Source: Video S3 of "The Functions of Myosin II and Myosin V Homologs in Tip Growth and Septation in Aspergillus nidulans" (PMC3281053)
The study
The authors identify two previously unstudied myosin heavy chain genes in the filamentous fungus Aspergillus nidulans, myoB (a myosin II) and myoE (a myosin V). They delete each gene and tag the products with fluorescent proteins to ask what they do in hyphal growth and septation.

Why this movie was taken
It is part of the basic description of where MyoE is in living hyphae. GFP (green) is fused to the C-terminal end of MyoE; the fusion is the only copy of the gene, under its own promoter, and supports normal growth. No drug treatment is mentioned for this movie. The exact strain is not stated for it (probably LO1975, MyoE-GFP). One panel, one green channel, no labels. Each frame is a single focal plane from a spinning disk confocal microscope, 0.2 s apart; 50 frames, so about 10 s in all. Playback is slowed 5-fold. No scale bar is given and no clock is printed.

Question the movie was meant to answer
Where is MyoE-GFP within the hypha, and how does its distribution behave over a few seconds?

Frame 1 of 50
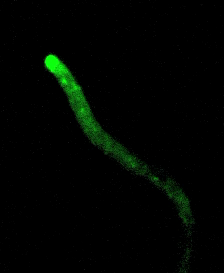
A hypha of *Aspergillus nidulans* grows only at its tip, where secretory vesicles fuse and deliver membrane and the enzymes that build the wall. In filamentous fungi, microtubule motors generally handle long-range delivery, while class V myosins carry vesicles over actin toward the apex, where vesicles gather in a cluster (the Spitzenkörper) before exocytosis. MyoE is this hypha's myosin V, and since MyoE-GFP is the only copy and supports normal growth, its signal should report where the working motor is. The movie asks how that motor is shared between apex and cytoplasm, and whether the pattern holds or shifts over seconds.

At the start the hypha is strongly polarized: MyoE is concentrated at the apex, far above the level behind it, although saturation there hides whether it forms a compact cluster or a broader cap. Behind the tip, a weaker diffuse pool fills the cytoplasm, probably motor not bound to cargo, with a few discrete puncta within it. These may be vesicles or vesicle clusters carrying several motors, but one frame cannot show whether they move or in which direction. The pool fades away from the tip, though the older hypha probably also leaves the focal plane, so the fading need not be a true gradient.

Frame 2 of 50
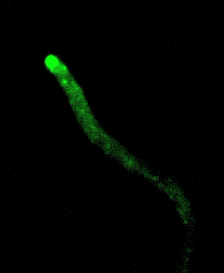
The hypha keeps its MyoE polarized: over 0.2 s the apical pool stays in place and remains far stronger than the cytoplasm. Other MyoE-GFP hyphae in this study lengthen by less than half a hyphal width per minute, so no visible advance is expected. Steady apical position fits either motors held there or motors exchanging in balance, and it cannot separate the two. The cytoplasmic signal falls by about a sixth along the whole hypha, too evenly for motors leaving one place; fluorophore loss under new illumination is more likely.

The clearest punctum, just behind the apex, stays essentially where it was, so whatever carries this MyoE is probably tethered, paused or between runs. A slow run would shift it only a fraction of the hyphal width in this time, so it is not excluded. Well behind, the peak of a diffuse patch lies about a quarter of a hyphal width nearer the tip, too small a step to call transport. A midline punctum has weakened and a patch along the flank near the tip is more distinct; cargo crossing the thin focal plane could do this, but so could noise.

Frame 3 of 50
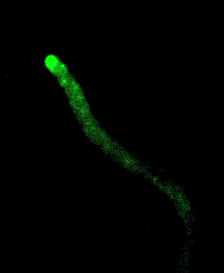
The hypha holds its apical MyoE in place while a loose group of motors well behind the tip shifts toward it. The peak of the diffuse patch has moved tipward in both steps, by about half a hyphal width in 0.4 s, and it is sharper now than at the start. Motor-bearing vesicles carried along a track would do this; so could neighbouring vesicles brightening in turn within a loose group, and three frames of a soft-edged patch cannot exclude that.

The punctum just behind the apex behaves differently, keeping its position through the same three frames. Budding-yeast myosin V carries secretory vesicles at about 3 µm per second (PMC9671497), which over 0.4 s would be a noticeable part of the hyphal width. A sustained run along the hypha now looks unlikely for this MyoE, which is probably tethered or paused, perhaps on a vesicle cluster or an actin structure, though the movie does not show what it is bound to. The flank patch near the tip persists, so it is probably more than noise. The cytoplasm dims further everywhere, which still fits bleaching.

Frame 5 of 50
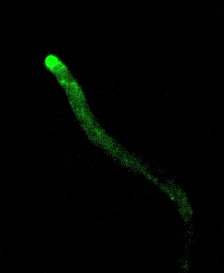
The hypha keeps its apical MyoE in place, while farther back its motors split between held and shifting groups. The punctum just behind the apex stays within about a spot's width of its starting place through 0.8 s, dimming then recovering, so it is still probably tethered or paused. On the opposite flank, a patch at nearly the same level has become more distinct, so the two almost form a band across the hypha; nothing shows a structure linking them.

The diffuse patch that shifted tipward has slowed and dimmed, and it now lingers more than half a hyphal width nearer the tip than where it began. In the narrow stretch of the hypha, a punctum sharp at first appears to set off tipward, by about half a hyphal width in 0.4 s, with a weaker spot left near its starting place. That could be one cluster starting a run or a second one entering focus. A small sharp punctum on the inner flank of the bend is absent at first, then present in two frames at about the same place; it probably entered the focal plane, though motors gathering on cargo is also possible.

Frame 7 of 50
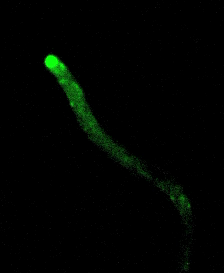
The hypha keeps its MyoE concentrated at the apex while a faint punctum continues tipward out of the narrow stretch, by about half a hyphal width in 0.4 s. It keeps a direction over successive frames, as a vesicle cluster on a track would, but it is so dim that separate clusters entering focus could mimic it. The diffuse patch ahead of it barely moves over the same time, so a flow of the whole cytoplasm is not carrying both.

Nearer the apex, motor-bearing spots stay local. A small punctum on the flank, behind the earlier subapical one, is visible at the same place in two successive frames, and another is clear against the flank just behind the apical pool. Their nearly fixed positions would suit motors paused on cortical actin or on vesicles near the membrane, though no label tests that and entry into focus could explain their appearance. The subapical punctum dims in place, while the patch opposite spreads along its own flank, so their apparent band was probably a chance alignment. At the bend, the inner-flank punctum persists and two others become clearer, too faint at first to track securely.

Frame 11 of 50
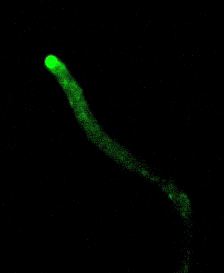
The hypha still holds its MyoE at the apex, while its cytoplasmic spots mix short tipward shifts with long pauses. The faint punctum that left the narrow stretch reaches its tipward mouth and, if it is the same object, stops there, sharp and still for the last 0.4 s. The diffuse patch ahead of it does the opposite: after about a second nearly still, it starts to creep tipward again over the last two steps. Stop-and-go movement of this kind suits motor-bearing vesicles that engage and lose their tracks.

The subapical punctum stays within about a spot's width over 0.8 s, and the flank punctum behind it fades and partly recovers at one site, as does the inner-flank punctum at the bend. Motor clusters bobbing through the thin focal plane would explain this, and so could noise around dim, tethered cargo. A diffuse midline spot edges away from the tip by roughly a third of the hyphal width in 0.6 s; if it is one object, its cargo was probably drifting or riding on other transport, since myosin V should carry cargo tipward on actin if filaments are oriented that way.

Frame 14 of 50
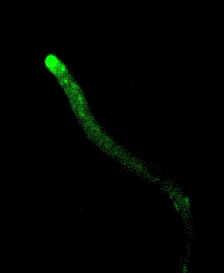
The hypha sends two loose groups of MyoE toward the tip in these 0.6 s. The spot paused at the mouth of the narrow stretch broadens and leaves, covering about half a hyphal width, and the diffuse patch ahead of it, which had begun to creep, now moves about as far. Both lie some nine to eleven hyphal widths behind the apex, where microtubule motors hauling vesicles with MyoE aboard are more likely than actin alone: tropomyosin-marked actin cables in this species grow from the tip and average about 3 µm long (PMC4860496), though that marker may miss other actin.

Nearer the apex, MyoE stays local. The subapical punctum dims and then becomes sharper than before without advancing, and the midline spot that had edged rearward now holds its new position, so that shift was short rather than the start of a run. Other spots are briefer. One behind the midline punctum is distinct for a single frame; in the next, another is clear nearer the tip, but linking them would need more than a hyphal width in 0.2 s, so they are probably separate objects. A flank spot reappears beside the apical pool; an arriving vesicle is possible, but no approach is visible. At the bend, the outer-flank spot sharpens and stays put.

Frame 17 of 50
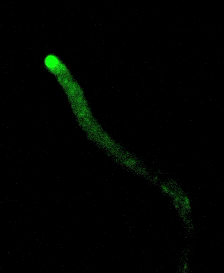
The hypha is moving MyoE toward the tip. The patch that left the narrow stretch advances about two-thirds of a hyphal width in 0.6 s. For a hypha roughly 3 µm wide, usual for this species, that is about 3 to 4 µm per second: faster than the 1.6 µm per second mean reported for chitin-synthase particles here (PMC4425547), and near the 3 µm per second of myosin V carrying vesicles in budding yeast (PMC9671497). Speed alone therefore cannot name the motor, though the distance from the tip favours microtubules. MyoE could be driving a loose vesicle group or riding on it; successive objects crossing the focal plane are a less likely reading of so steady an advance.

At the bend, signal on the inner flank stretches and then gathers at the entrance to the narrow stretch, about half a hyphal width nearer the tip, as if another cluster were setting off. The rest of the cytoplasmic MyoE stays local: the subapical punctum dims in place, a midline punctum brightens then fades within about a spot's width, and a punctum in the narrow stretch and the outer-flank spot hold position. The flank spot beside the apical pool vanishes by the next frame, without showing whether its motors merged with that pool, dispersed or left focus.

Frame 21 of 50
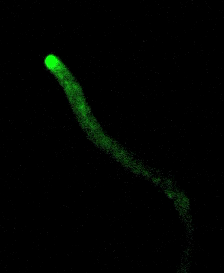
The hypha carries the same MyoE patch on toward the apex, about one hyphal width in 0.8 s, with the slowest step first. On a 3 µm hypha that is again 3 to 4 µm per second, and the run has now lasted well over a second. A run that long, still about nine hyphal widths behind the tip, fits microtubule motors carrying vesicles with MyoE aboard, though MyoE walking on actin remains possible. The patch changes shape and fades as it goes, so by the end its identity is uncertain.

The cluster from the inner flank of the bend shifts a further half hyphal width into the narrow stretch in the first 0.2 s and is then lost beside the punctum already held there. It may have stopped at that place, but such a fast step could also be two objects.

Elsewhere MyoE stays local. A midline punctum between the patch and the apex sharpens and holds position in the last two frames. The outer-flank spot at the bend dissolves into diffuse signal, probably by leaving focus or dispersing. The apical pool keeps its position, and with its signal saturated, any delivery is too small to see.

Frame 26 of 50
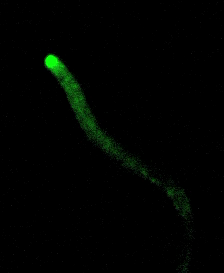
The hypha keeps most of its resolved MyoE spots local over this second, and they end without travelling. The midline punctum holds its site for about 0.4 s and then is gone by the next frame; a flank spot nearer the tip lasts only two frames. A subapical punctum stays within about a spot's width for roughly 0.4 s before fading. Vanishing without displacement suggests that tethered or jostling vesicle clusters leave focus or disperse, rather than being carried off along the hypha.

The narrow stretch now shows two puncta. Their spacing changes little, and both shift tipward by no more than about a spot's width, as would suit motor-bearing cargo held or slowly drifting there. The inner-flank spot at the bend also persists.

The patch that ran tipward fades out without a continuing track, so its MyoE cannot be followed to the apex. Signal just behind the apical pool fluctuates, but the pool itself stays put, and no punctum is seen joining it.

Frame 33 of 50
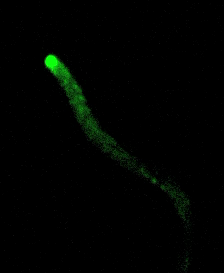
The hypha now sends a compact MyoE punctum on a directed run. The inner-flank punctum at the distant bend lingers within about a spot's width for roughly 0.6 s, then moves into the narrow stretch toward the tip, covering about three-quarters of a hyphal width in the next 0.8 s. On a 3 µm hypha, that is close to 3 µm per second, a little slower than the earlier patch, and this object is compact enough to follow in every frame. A paused vesicle cluster that engages a track would move this way. It lies about fourteen hyphal widths behind the apex, which favours a microtubule motor hauling it with MyoE aboard; MyoE walking on actin is not excluded.

The punctum just ahead creeps much less, by about a spot's width, so the gap between them closes. That argues against whole-cytoplasm flow or hyphal drift carrying both.

Nearer the apex, a flank punctum sharpens and holds its site for about 0.4 s, like other locally confined MyoE. The apical pool keeps its position, far ahead of the moving punctum, so no delivery is seen.

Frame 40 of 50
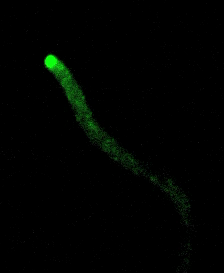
The hypha carries the running MyoE punctum on through the narrow stretch until it closes on the one held ahead of it. The rear punctum advances about half a hyphal width in the first 0.6 s, while the middle one stays put; the two meet as one short streak, and by 0.8 s a single compact punctum remains near the middle one's site, with only faint signal behind it. The run has then covered more than a hyphal width since it left the bend. The remaining punctum keeps its place, within about a spot's width, for 0.6 s while dimming. Vesicle clusters that lose their track or meet tethered cargo would probably stop this way, but fusion is not shown, because one may simply have left focus, and nothing shows the run reaching the apex.

The leading punctum of the three at the start vanishes without a tipward track. At the end, another spot appears on the inner flank of the bend and begins to edge tipward. Nearer the tip, a midline spot sharpens in the last two frames and stays local, while the apical MyoE pool keeps its position.

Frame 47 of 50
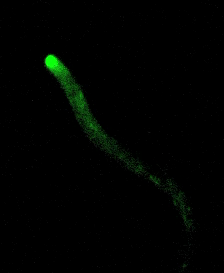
The hypha sends another MyoE spot from the bend into the narrow stretch. Over the first 0.6 s it moves about three-quarters of a hyphal width tipward, then merges by eye with the punctum held there, which brightens at the same time. Added motors or vesicles would do that, and so would a shift in focus. An earlier punctum took the same route to the same place, so the stretch may be a waypoint where cargo stops. A fainter patch ahead of the stretch also shifts tipward, by about a hyphal width in a second, but it is too dim to trust as one object.

The held punctum itself stays within about a spot's width throughout, fading and recovering, and ends as a short streak along the hypha. Travel at the speed of the arriving spot would have taken it more than a hyphal width, so tethering is likelier than a brief pause. The streak could be a second vesicle cluster beside it or small motion during the exposure.

The midline spot nearer the tip jitters around one site. A patch on the outer flank between it and the apex appears and holds its position for at least 0.4 s, with no visible approach, so it probably entered focus or gathered motors locally. The spots that sharpen at the bend are too brief to track. The apical pool keeps its position.

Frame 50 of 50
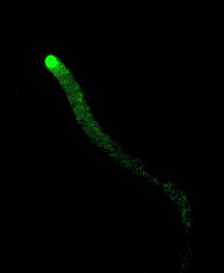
The hypha ends the movie as polarized as it began: MyoE remains massed at the apex, and over 0.6 s no punctum makes a sustained run toward it. The outer-flank patch dims and then sharpens at the same site, so it has now stayed put for about a second. This fits motor-bearing vesicles held near the cortex better than passing cargo. The midline spot shifts tipward by no more than a spot's width before blending into the diffuse pool, and the punctum in the narrow stretch fades in place. Both could have left focus or dispersed; neither shows release onto a track.

Over 10 s, MyoE stays massed at the apex while its cytoplasmic spots behave in two ways. Near the tip they flicker at fixed sites. Many hyphal widths behind it, several run tipward for a second or so between pauses, and no comparable rearward run stands out. Motors could therefore reach the apical region on vesicles hauled from behind, but no run is followed into the pool, which may be sustained by motors retained on apical actin and vesicles, by balanced exchange with the cytoplasm, or by both. Photobleaching recovery at the tip could measure that exchange.

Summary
An *Aspergillus nidulans* hypha extends where secretory vesicles fuse at its tip. In filamentous fungi, microtubule motors generally make the long hauls, and myosin V acts on actin near the apex. Here the hypha kept MyoE massed at its apex from 0 to 9.8 s, with a diffuse cytoplasmic pool behind it, probably motor not bound to cargo, and scattered puncta, probably motor-bearing vesicle clusters. Near the tip these flickered within about a spot's width of one site; the subapical punctum did so from the start. About nine to fourteen hyphal widths back, several ran tipward between pauses: a patch at 1.6–2.8 s, a second at 2.0–4.0 s, and compact puncta entering the narrow stretch from the bend at 5.6–7.0 s and 7.6–8.4 s. They covered about 0.8 to 1.3 hyphal widths per second, or 2.5–4 µm per second if the hypha is 3 µm wide. Both compact puncta stopped beside one held in the narrow stretch. No run was followed into the apex. No tip extension was visible, as expected over 10 s. Cytoplasmic signal fell by a quarter in 0.4 s and by about half overall, probably through bleaching. Saturation hides similar loss at the apex, so only the pool's position is shown to be steady.

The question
The movie answers this well for location and partly for behaviour. It clearly shows MyoE concentrated at the apex, with a weaker cytoplasmic pool and puncta behind it, and that this polarity persists for 10 s (compare frames 1, 17, 33 and 50). Puncta do two things: they flicker in place, such as the subapical one in frames 1–5, or they run tipward, as in frames 11–21, 29–36 and 39–43. No rearward run stands out from noise, although chitin-synthase particles run both ways in this species (PMC4425547), as do GFP-SynA particles in this study's own movie. The movie does not resolve the structure of the apical pool, motor exchange with the cytoplasm, or delivery to the tip. In the study's control movie of MyoE-GFP, the pool is a compact spot at the tip, as expected for the Spitzenkörper.

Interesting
First, MyoE moves tipward far behind the apex. Tropomyosin-marked actin cables here grow from the tip and average about 3 µm (PMC4860496), so MyoE is probably riding vesicles hauled by microtubule motors. The speed does not decide, because budding-yeast myosin V carries vesicles at about 3 µm per second (PMC9671497). I am fairly sure of the runs, less of the motor. Benomyl or latrunculin, with kymographs from brighter, thicker-volume imaging, would test this.

Second, several puncta hold position, including one in the narrow stretch where runs seem to end. The hypha probably leaves focus there and the plane may graze its cortex. MyoE may be tethered at cortical actin or endocytic sites. I am moderately sure of the confinement but not of the cause. Two-colour imaging with Lifeact or fimbrin, in z-stacks, would test it.

Third, the apical pool stays in place with no visible arrivals. Actin is needed to keep it: it disperses in cytochalasin in this study's own movie and weakens in latrunculin (PMC3237463). Whether actin retains the same motors, or exchanges them as single molecules too dim to see, is open. Unsaturated imaging with photobleaching recovery would separate these, and bleaching the cytoplasm repeatedly would show whether the apex depends on it.

